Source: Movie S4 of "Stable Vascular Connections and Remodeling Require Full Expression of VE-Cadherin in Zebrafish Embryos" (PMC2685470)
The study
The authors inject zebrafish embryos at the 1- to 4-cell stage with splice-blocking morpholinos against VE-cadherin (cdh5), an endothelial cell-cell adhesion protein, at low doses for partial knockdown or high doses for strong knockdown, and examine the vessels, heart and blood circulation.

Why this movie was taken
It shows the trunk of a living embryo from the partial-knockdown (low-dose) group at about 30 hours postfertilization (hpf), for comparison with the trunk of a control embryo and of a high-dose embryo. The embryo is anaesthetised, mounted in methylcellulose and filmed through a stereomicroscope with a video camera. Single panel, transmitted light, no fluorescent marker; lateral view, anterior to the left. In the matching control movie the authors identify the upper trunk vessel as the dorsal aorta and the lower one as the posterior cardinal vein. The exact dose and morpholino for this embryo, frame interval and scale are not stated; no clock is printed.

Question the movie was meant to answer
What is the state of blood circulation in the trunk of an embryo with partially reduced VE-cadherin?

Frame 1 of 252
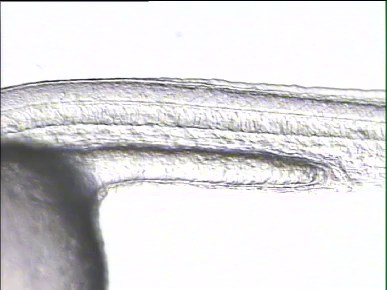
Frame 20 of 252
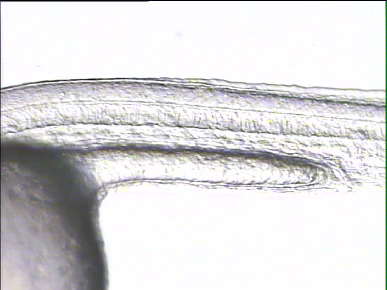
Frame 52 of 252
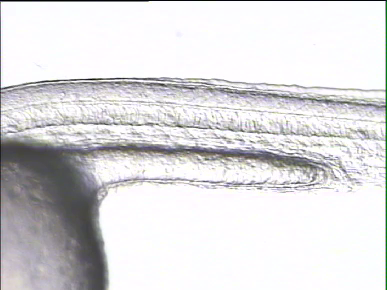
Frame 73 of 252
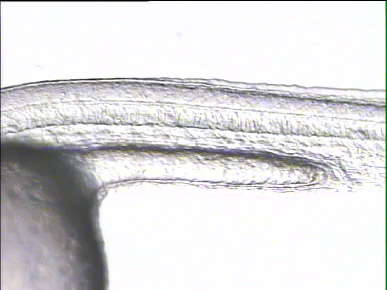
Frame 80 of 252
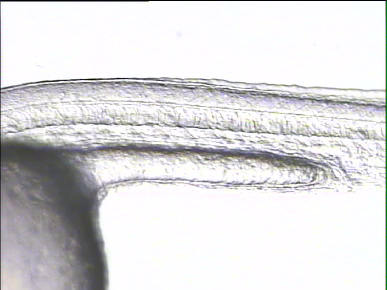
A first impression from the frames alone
Near-normal pulse rate but slower cell movement after partial VE-cadherin knockdown. The frame-by-frame notes record aortic surges about every 14 frames throughout, close to the 15 frames recorded for the control trunk. Aortic cells here move only about half as far per frame as in the control, and venous cells also lag. The pacemaker therefore seems largely spared while transport per beat falls. Inference: each beat ejects less blood, because of poor filling, weak ejection or an incomplete inflow or outflow connection. The alternative is a wider aorta carrying the same volume more slowly. The high-dose trunk shows no directed flow, so low dose may be an intermediate state of one defect. The comparison assumes equal frame rate and scale and uses one embryo per group.

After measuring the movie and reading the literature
Normal heartbeat, but slower and sparser blood flow
In the one low-dose zebrafish trunk filmed, the pulse was as frequent as, or slightly faster than, in the one control trunk, yet visible blood cells were about half as dense and moved at roughly half the control speed in the main artery and a third to a half of it in the main vein.

What cannot be tested comes first: there is one embryo per dose, with no chamber volumes, lumen walls, siblings or record of anaesthesia time. Cause and mechanism therefore stay open.

What is seen is clear. Kymographs of the low-dose trunk show individual cells moving tailward in the aorta in surges and returning in the vein. The control is packed with faster cells, and the high-dose trunk has no directed flow.

The aortic pulse repeats every 13.65 frames in the low-dose trunk and every 15.11 in the control; heart motion in the head movies gives 13.79 and 15.06, and 12.60 at high dose. The rate is near normal, about 10% faster if anything.

Cells do not keep up. Aortic cells average 2.32 against 4.95 px/frame, with 6 of 6 low-dose windows below 5 of 5 control windows, and advance about 39 against 86 px per beat. Other estimates put the aortic ratio nearer 0.6, so the range is 0.46-0.6. Venous cells average 1.08 against 3.91, but longer lags give up to 0.48 of control, at weak correlation, and pausing or creeping cells lower the mean. A greater lag in the vein than the artery is therefore not secure. The mild head movie shows a slow return stream on one of two lines, perhaps in the same fish.

Artefacts do not explain the slowing: trunk scale matches, no frames repeat, and synthetic speeds are recovered to 0.25 px. The moving-cell band is no wider than in the control, arguing weakly against a dilated aorta.

Visible cell density is also about half, so delivery of cells falls to roughly a fifth to a quarter (inference). The paper reports that cell deficit from these movies, and a regular beat, and blames cells blocked in the head. No speed appears in the passages searched.

Less blood ejected per beat fits, as does a partial form of the high-dose connection failure. So do ordinary rivals: tricaine lowers velocity and stroke volume with little change in rate (PMC1955438), and circulation is only just beginning near this age (PMC2808391). In ccm2 morphants fewer cells went with faster peaks, so few cells alone need not mean slow flow.

Verdict: slow flow confirmed in 1 of 1 low-dose trunk; cause open; mainly numbers added to a reported impairment.

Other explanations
1) Anaesthesia or handling, about 0.2. For: tricaine lowers aortic velocity and stroke volume while heart rate stays fairly steady (PMC1955438), the same pattern; embryos were anaesthetised for filming. Against: same protocol stated for all, slightly faster pulse; exposure time unknown, untestable here.
2) Early or late-starting circulation, or ordinary sibling range, about 0.25. For: PMC2808391 says circulation had just begun at 32 hpf, with 9% of controls lacking it; sparse cells fit early flow. Against: faster pulse and similar general form in the stills, not staged quantitatively.
3) Sampling of slow cells near the wall, about 0.1 as sole cause. For: creeping and pausing venous cells. Against: aortic slowing in 6 of 6 windows; no significant speed difference across the aorta at 48 hpf in PMC1955438. It probably adds to the venous deficit.
4) Wider aorta at equal flow, under 0.05 on present evidence: moving-cell band about 3 rows at half height v 4 in control; weak test, as sparse cells may not fill the lumen.
5) Frame-rate or zoom mismatch, under 0.03: trunk scale matches, control trunk and head pulses agree, and a twofold error would require a twofold heart-rate difference.

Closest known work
Nearest: PMC2685470 (opened, the source): same two movies, regular beat and fewer trunk cells. Left as new: only the numbers, i.e. speed about half in the aorta, a third to a half in the vein, and a pulse about 10% faster, in one embryo.
PMC2808391 (opened): cdh5 morphants with visibly impaired circulation by 32 hpf, few circulating erythrocytes and poor cardiac contraction, normal red cell mass. Same direction; graded by eye, no dose sensitivity over its narrow range, no cell velocity in the passages read.
PMC1955438 (opened): tricaine lowers velocity and stroke volume at fairly steady rate; ccm2 morphants have fewer circulating cells but higher peak velocity from an arch constriction, the opposite speed change.
PMC9251365 (opened in part): red-cell speed and hematocrit from 2 dpf, too late to give the 30 hpf control range.

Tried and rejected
Frame-rate or zoom mismatch, duplicated frames and 24-frame keyframes as causes. Wider aorta (weak test). Automatic linking in the crowded control aorta (4 tracks only), not used. Surge peak picking in the low-dose aorta missed beats (14.5 +/- 3.4 frames); the spectral period is used. The low-dose vein gave no reliable pulse. Head-movie aortic speeds not usable. Overall fluctuation amplitude as a flow measure was rejected: the severe head movie, described as having no circulation, scores higher in the trunk (2.95) than the mild one (2.19), evidently body-edge motion. Heart-region fluctuation (10.7, 8.6, 7.6; control, mild, severe) depends on orientation and focus and is not used as stroke volume.

